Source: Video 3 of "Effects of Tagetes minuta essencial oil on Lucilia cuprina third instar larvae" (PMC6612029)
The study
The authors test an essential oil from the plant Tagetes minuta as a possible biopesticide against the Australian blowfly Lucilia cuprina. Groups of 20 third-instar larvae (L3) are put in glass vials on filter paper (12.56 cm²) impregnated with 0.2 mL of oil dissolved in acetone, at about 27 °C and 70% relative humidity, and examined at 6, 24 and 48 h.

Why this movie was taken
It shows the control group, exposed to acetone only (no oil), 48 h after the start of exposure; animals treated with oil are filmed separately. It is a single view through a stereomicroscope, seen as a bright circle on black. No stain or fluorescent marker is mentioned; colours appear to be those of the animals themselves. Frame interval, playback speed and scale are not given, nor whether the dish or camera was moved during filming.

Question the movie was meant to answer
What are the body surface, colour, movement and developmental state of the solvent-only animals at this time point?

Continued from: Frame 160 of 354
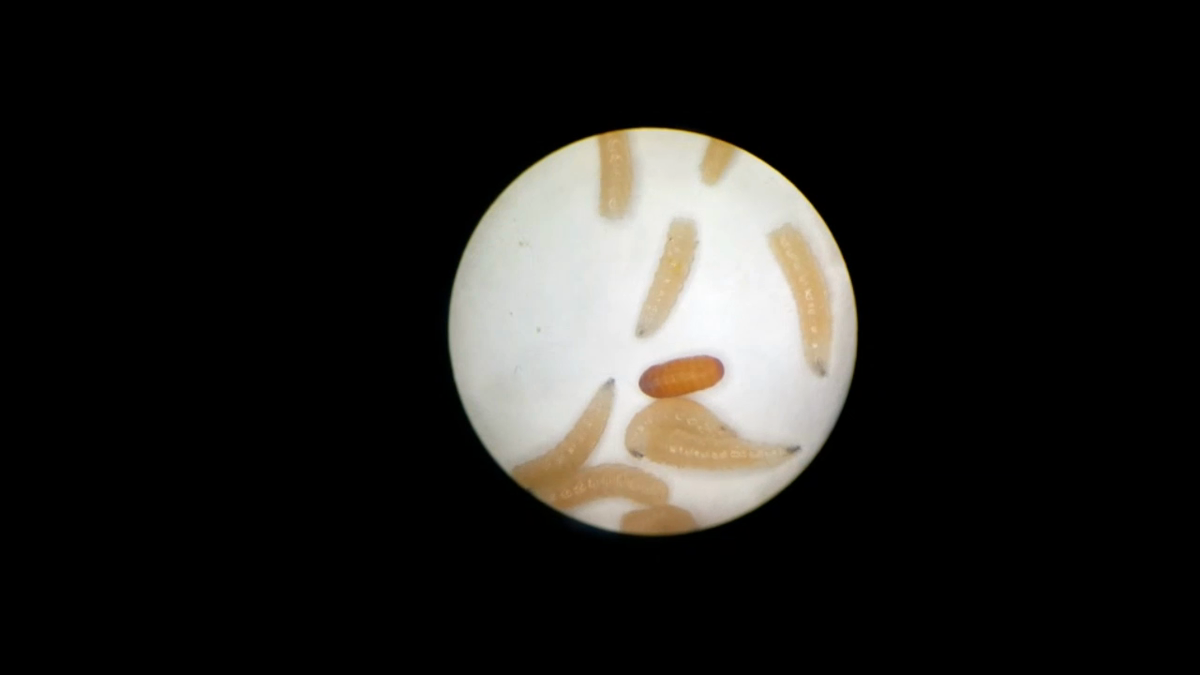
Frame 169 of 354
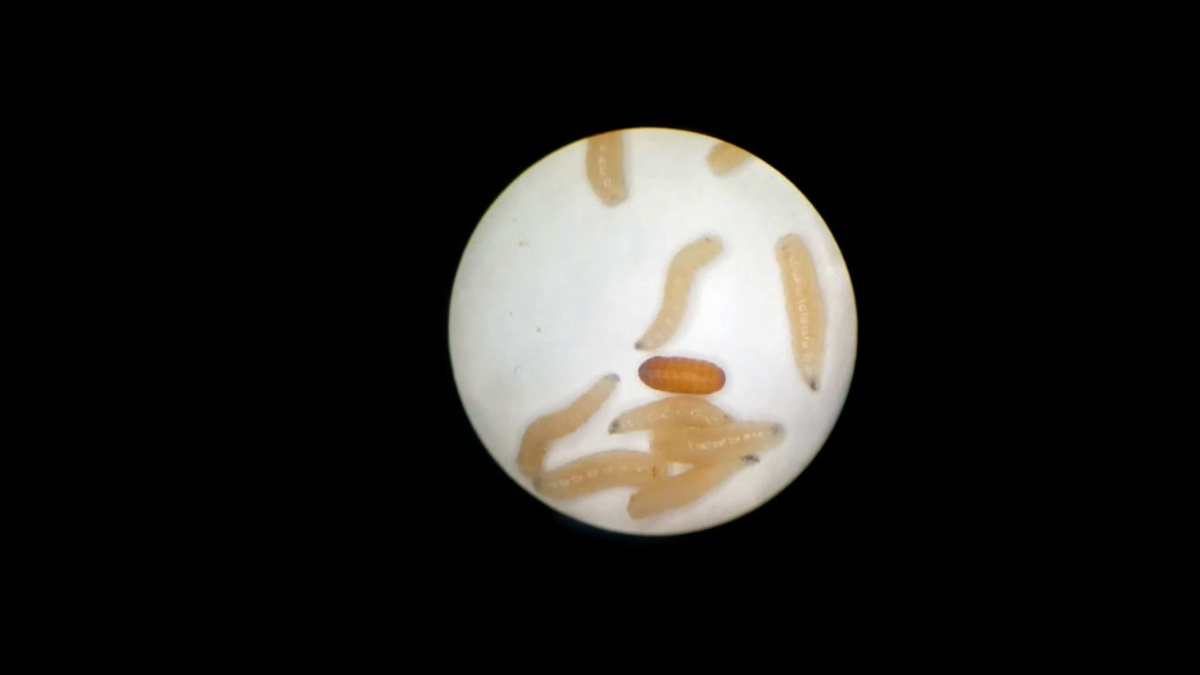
The climber releases its tight head curl, again showing that a bent larva holds a reversible muscular posture. It keeps its mouthparts tucked against its companion's rear for most of the interval, then swings its head out into open space. Longitudinal muscles on the inner side of the bend probably relax while haemolymph pressure straightens the front.

Another larva pushes in from the rim with its dark mouthparts leading. As these reach the companion's head, the companion withdraws its pointed snout and becomes blunter, perhaps a touch-evoked retraction, though ordinary crawling could also explain it.

The formerly arched larva extends its mouthparts toward the puparium, then bends its rear sideways. Its scalloped flanks smooth out and its yellowish patch fades from view, so neither was a fixed change in the cuticle. The third larva bends sharply and turns its head toward the puparium, which early on pivots by nearly 30° against the climber's bulging flank without deforming. No other animal tans.

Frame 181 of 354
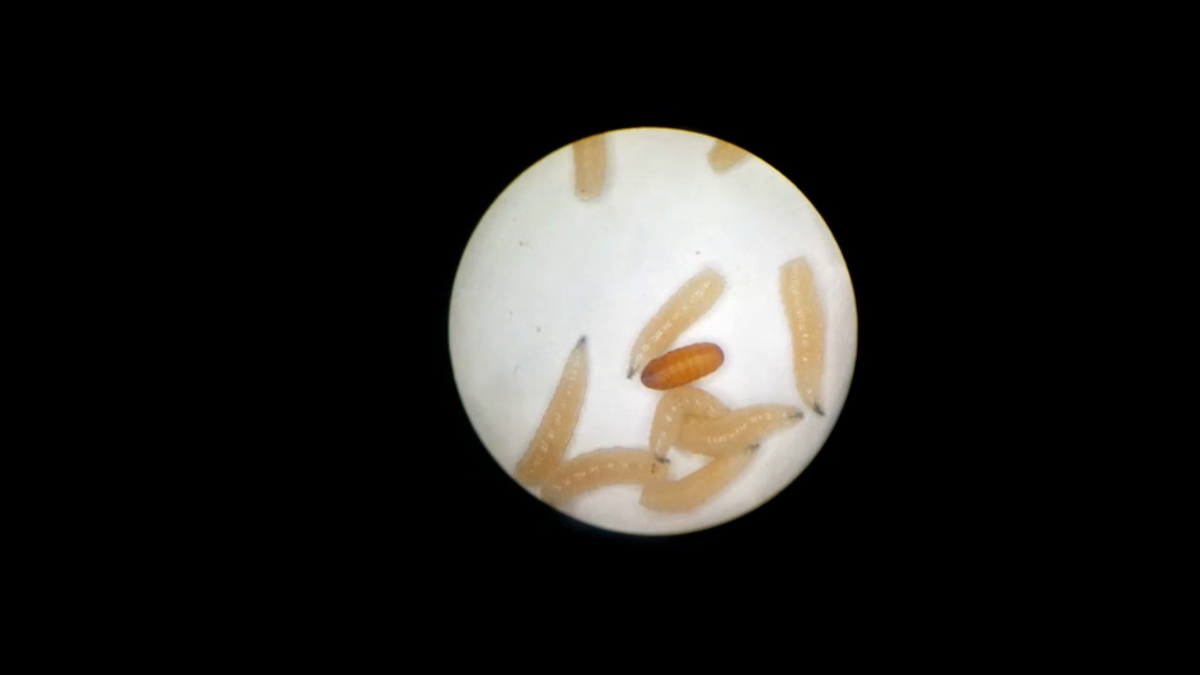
The formerly arched larva takes another crawl step in a readable sequence: it draws up its rear, then pushes out its head. Its mouthparts stay almost in place beside the puparium while its rear closes in and its body straightens and thickens; only then does the blunt front narrow into a dark-tipped snout that slides around the case's end. The steady front suggests an anchor, probably the mouth hooks, while longitudinal muscles shorten the trunk.

The puparium turns by about 25° early in the interval as this larva's swelling front presses near one end, perhaps using the climber's flank as a fulcrum, and keeps its shape.

The climber curls again, reaching its mouthparts beside the brown-spotted rear of a larva near the rim; a resting body surface seems to attract probing, although chance contact is possible. The third larva straightens and swings its tapering head away from the puparium. The larva on the far side advances both rear and head. All these larvae remain pale and extensible, without new tanning.

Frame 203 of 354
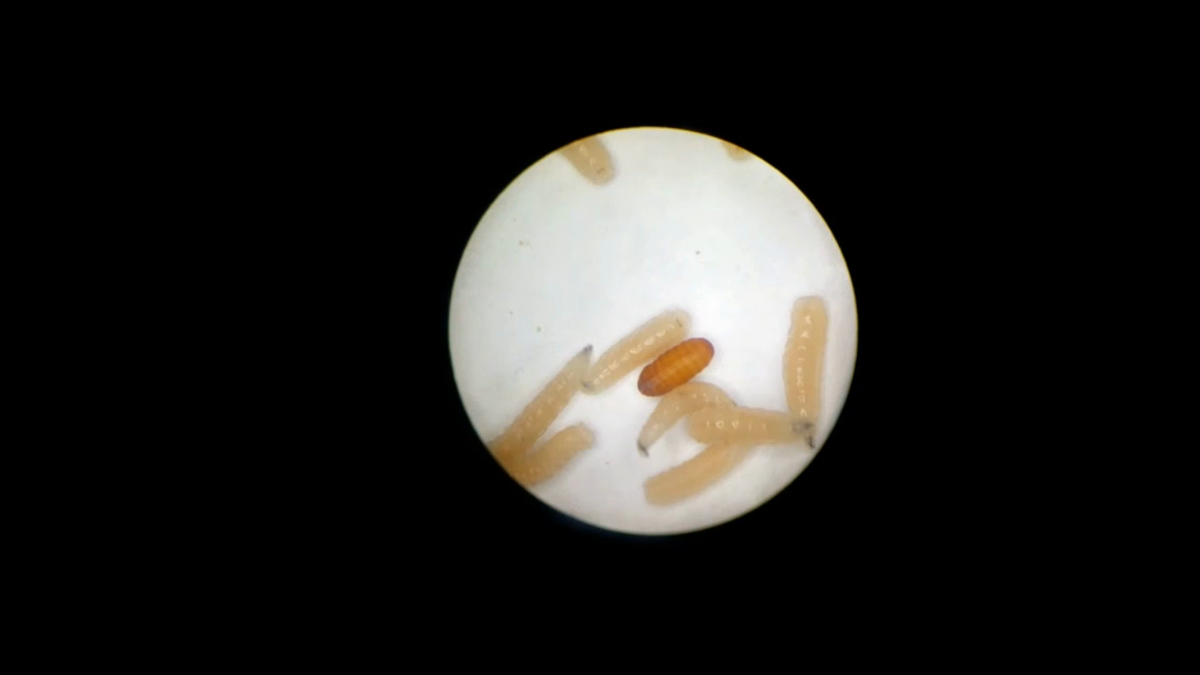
The formerly arched larva crawls past the puparium in two steps. It pulls in its snout while its rear closes up, thrusts a narrow, dark-tipped head into the open, then blunts again as its rear slides along the case. Alternating longitudinal shortening and haemolymph-driven extension probably power this. The puparium slips sideways by a small fraction of its length early on, rests, then turns by about 12° as the rear comes alongside, without deforming, again a passive push.

The larva opposite arches toward it until their mouthparts meet, then straightens and carries its head past. Contact probably redirects it, although its bend began beforehand. On the far side, two other larvae also bring their mouthparts together.

The climber keeps probing the spiracle-marked rear, lifting off and touching it again as that larva crawls away. It then sweeps its head through empty space, perhaps searching for the lost contact. The departing larva may be avoiding touch, but ordinary crawling would look the same. No larva newly tans or stays contracted.

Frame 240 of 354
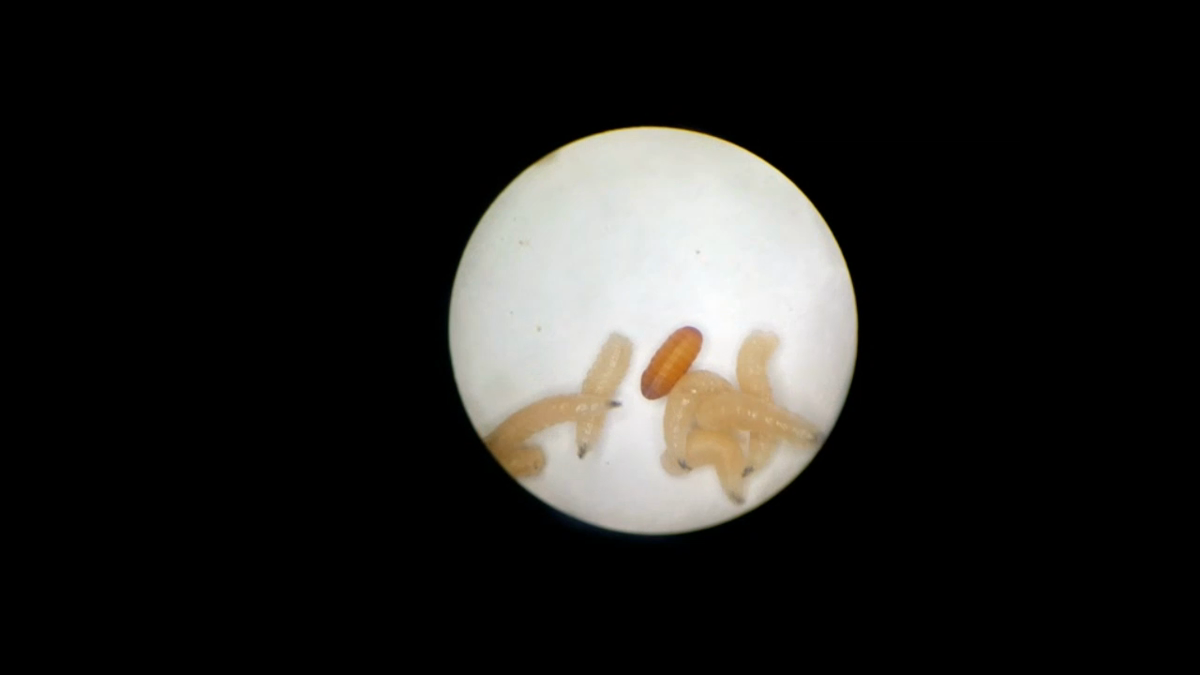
The formerly arched larva completes its departure from the puparium in a clear crawl step. It first stretches its mouthparts forward while its rear stays against the case, then shortens to a blunt front with scalloped flanks as its rear pulls away, and finally re-extends a pointed head. The puparium turns sharply early on, while wedged between this rear and the climber's arching trunk, but barely responds when the larva leaves, so it is pushed rather than gripped.

The larva opposite sweeps its head back, hooks it over this traveller and stretches across its trunk. Body contact thus does not reliably repel these larvae.

The climber curls, opens and curls again, returning its mouthparts to the neighbouring rear. That neighbour draws in its front and redirects its head outward, while another larva works its way beneath a companion through repeated head thrusts, its rear following later. All remain pale and extensible, without new tanning.

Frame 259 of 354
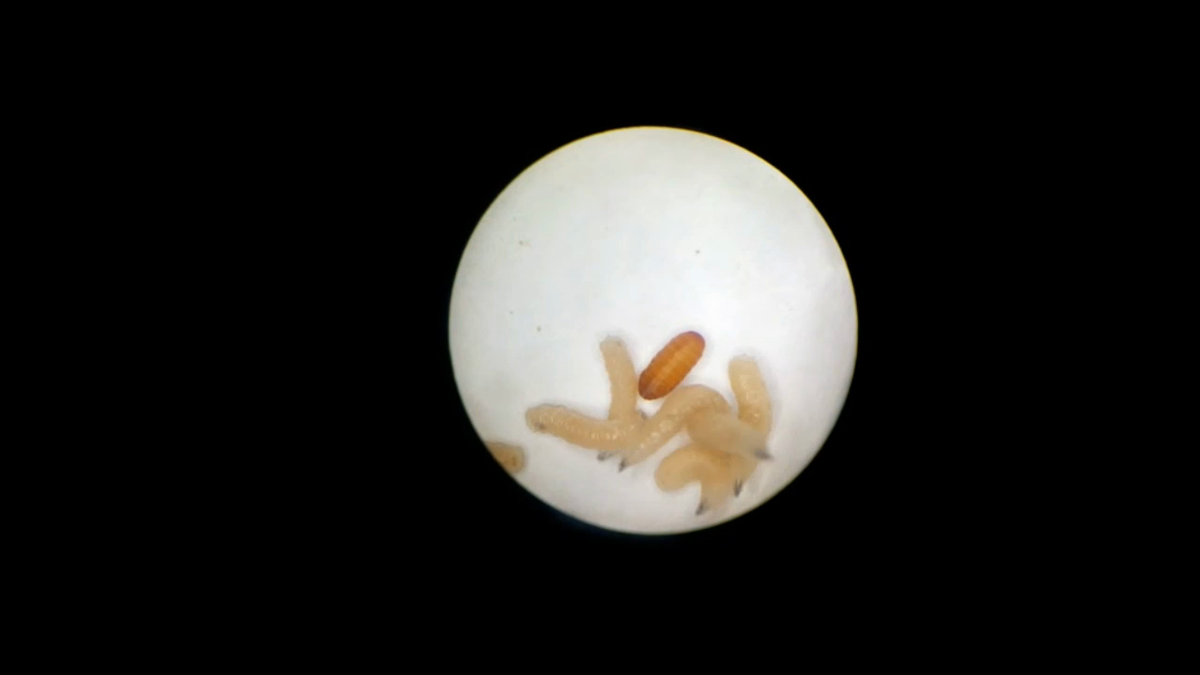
The larva that stretched over the traveller now completes that crawl step: its mouthparts stay almost in place beside the puparium while its rear comes in from the rim and its trunk shortens and thickens. It then tucks its front over its companion until blunt, and its dark tip re-emerges. A held head with an advancing rear again suggests anchoring by the mouth hooks, with longitudinal muscles drawing up the body. The traveller beneath keeps moving, swinging its rear to the puparium and re-extending its snout, so being crawled over does not immobilise it.

The climber holds its curl against its neighbour's rear, lifts away blunt-headed, then quickly thrusts a pointed snout toward the other pair. The larva lying across it shortens, then extends a blurred, probably raised head.

The puparium turns early against the climber's flank, then barely responds as that flank withdraws, fitting a one-way push. No larva newly tans or stays contracted, so the rest still behave as larvae.

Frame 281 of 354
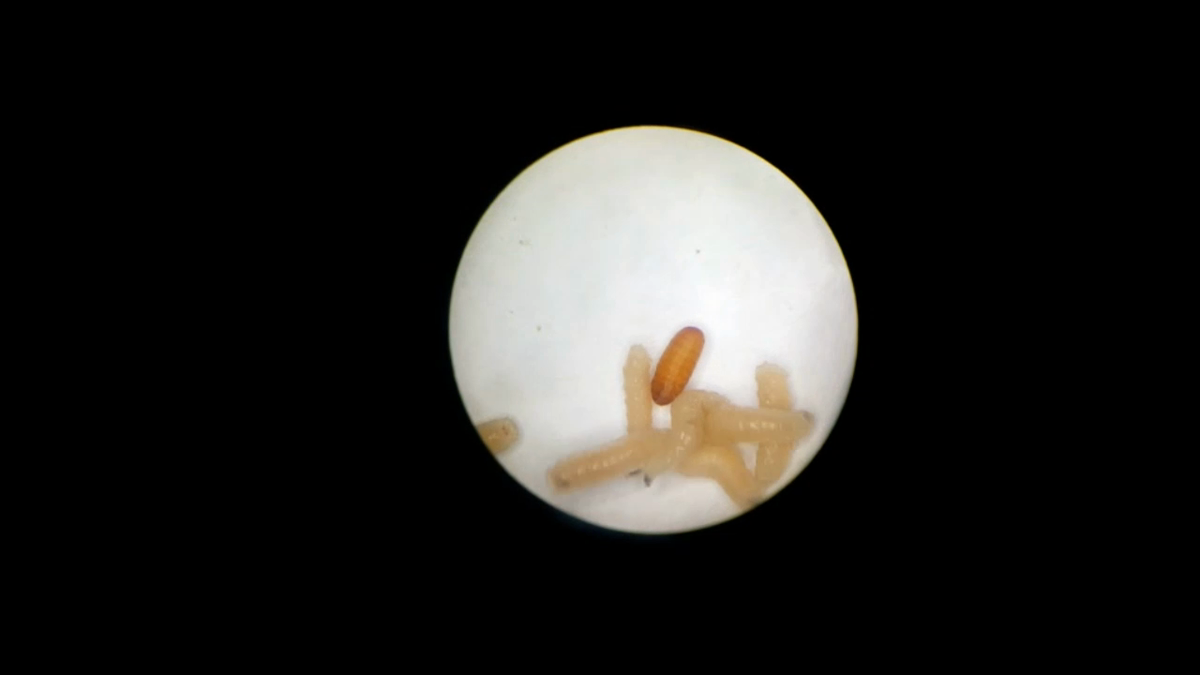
The larva lying across the climber sweeps its head sideways over another companion, then thrusts forward into a dark-tipped point and shortens to a blunt front. The swing is quick and the extension is held briefly before retraction. Its front now clearly overlies a trunk, which supports the earlier guess that the head was raised. Retractor muscles probably pull the mouthpart skeleton back inside the front segments. Its rear barely advances, so this is probing rather than a completed crawl step.

The climber also draws in its snout, and dark mouthparts later reappear at that spot, though overlap leaves it unclear which animal owns each tip. The formerly curled larva below straightens its bend, meets its neighbour's mouthparts and pushes on toward the rim. The larva lying over the traveller swings its brown-spotted rear late.

The puparium first turns by about 9° as a neighbouring trunk bends against it, then by about 30° the other way as that trunk straightens; its shape is unchanged, fitting passive pushing. No other larva shows tanning or lasting contraction.

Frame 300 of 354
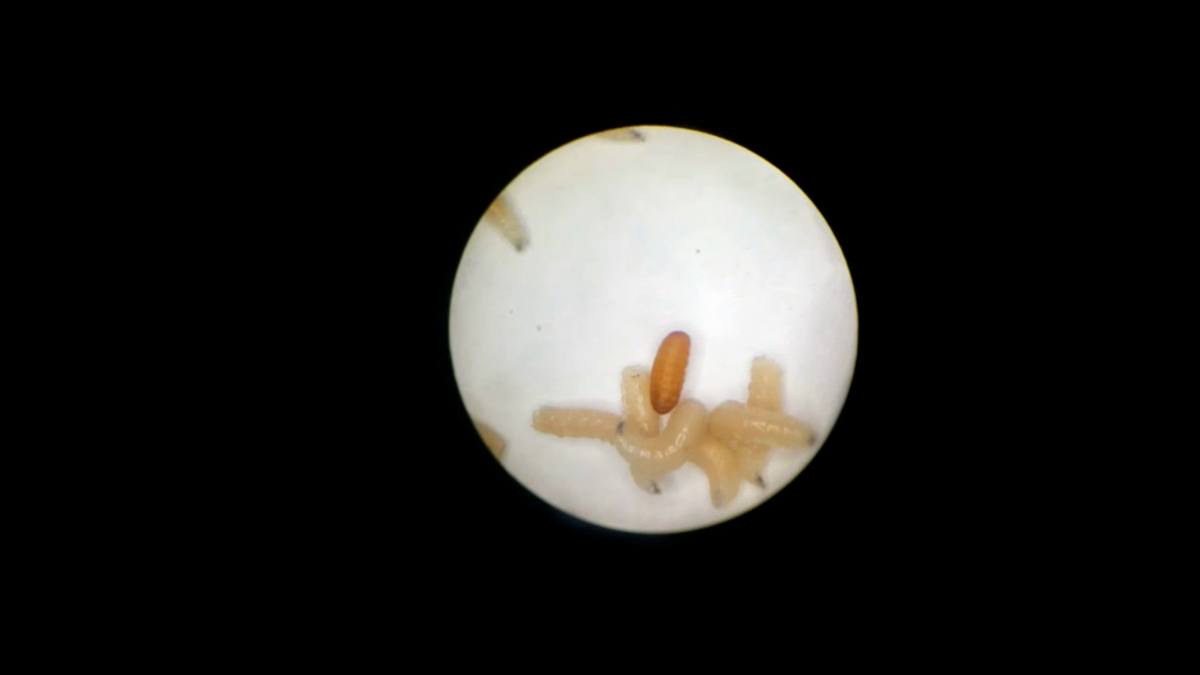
The larva bent around the puparium's lower end completes a crawl step over two neighbours, one lying upright beside the case and one stretched sideways. As the bodies separate, the earlier uncertainty over the two mouthparts resolves: one belongs to the crawler, the other to the upright larva, the former traveller. The crawler's head thrusts onto the sideways larva's trunk and then stays nearly in place while its rear comes free and its body folds into a U, its flank creased by segments. The mouth hooks may anchor it while longitudinal muscles draw the rear in. The dark mark on the sideways trunk is therefore probably the crawler's mouthparts, not a lesion.

The upright larva first bends its rear toward the puparium, then pulls it away, baring small paired brown marks that fit spiracles; its front blunts before a dark tip re-emerges on the other side of the crawler. Being crossed did not stop it. The sideways larva swings its rear to the rim and back.

The puparium turns by about 17° one way, then about 40° back as these bodies shift, without deforming. Late on, two more heads push in from the far rim, one abruptly, showing that larvae beyond this cluster are active too. No larva newly tans.

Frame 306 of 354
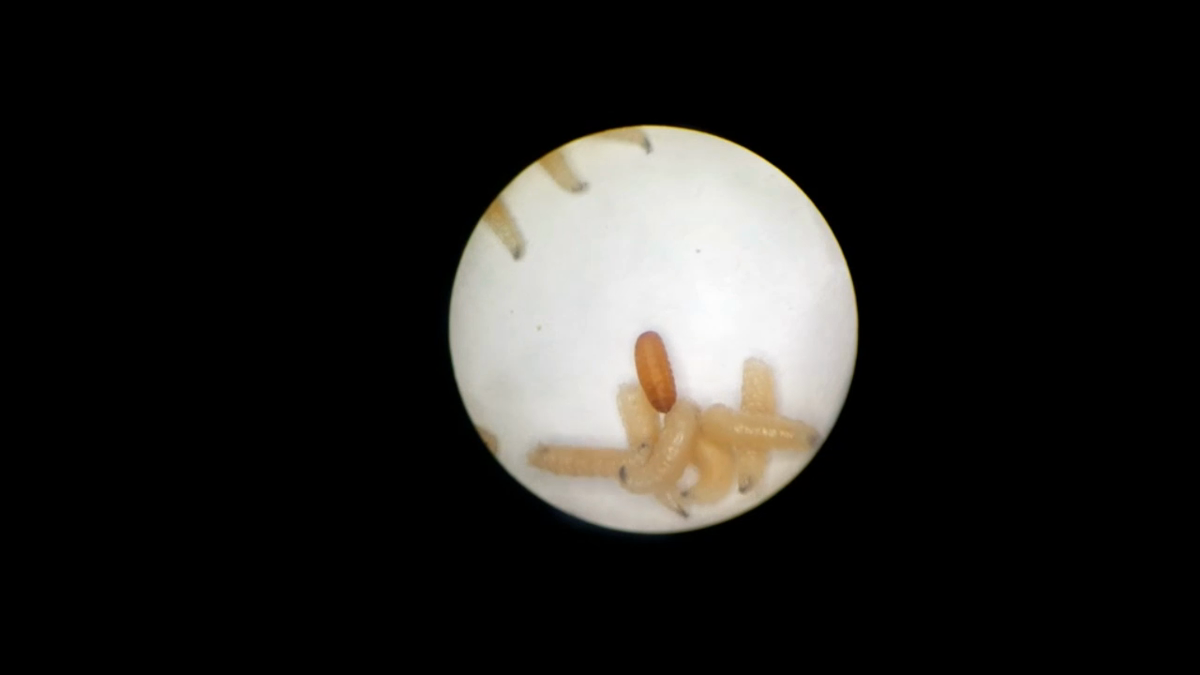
The larvae are steering and probing while the crawler over the pair shifts its bend. It draws its dark mouthparts and front sideways, away from the puparium, and its U loosens into a steeper bend, probably as longitudinal muscles on the inner side relax. The upright larva's snout, emerging beneath it, sharpens and thrusts out as a narrow, dark-tipped point, consistent with haemolymph pushed forward. As the crawler slides off, other dark marks appear against the spiracle-marked upright trunk. They are most likely the mouthparts of the sideways larva, whose head was last seen tucked beside that trunk; a lesion is unlikely, because they shift against the trunk.

A neighbour curls its hanging head inward until its mouthparts lie near that snout. On the far rim, a third head enters blurred, probably raised, then comes into focus beside two others.

The puparium swings by nearly 30° about its lower end, held between shifting trunks, then nearly stops. Its unchanged shape again fits passive levering. No other larva tans.

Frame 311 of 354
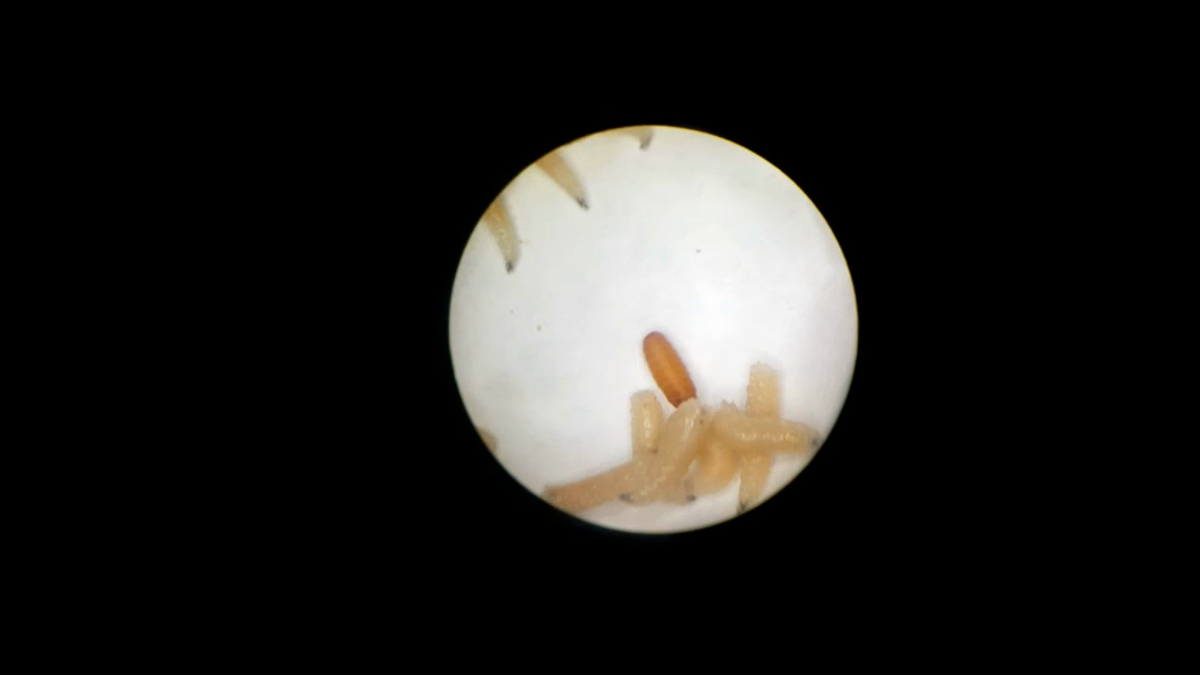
The crawler over the pair is opening its bend: its dark mouthparts shift only a short way toward the rim while its trunk goes from a U to an almost straight diagonal and its blunt rear, with small dark spots that fit spiracles, pushes out under the puparium's lower end. Longitudinal muscles on the inner side are probably relaxing, letting haemolymph pressure straighten the body against an anchored or wedged head.

Beneath it, the upright larva's pointed snout quickly retracts to a blunt end beside the neighbour's mouthparts, as the sideways larva swings its brown-marked rear steadily toward the rim. The dark marks lying against the upright trunk sit where the sideways larva's front end runs in beneath the crawler, so they are probably its mouthparts, drawn close in.

The puparium first tips a further 20° away from the crawler, then jumps sideways toward it as the rear pushes out, undeformed and still passively levered. One far-rim head narrows and extends while another withdraws, and the larva beneath its companion thrusts its mouthparts to the near rim. No other larva tans.

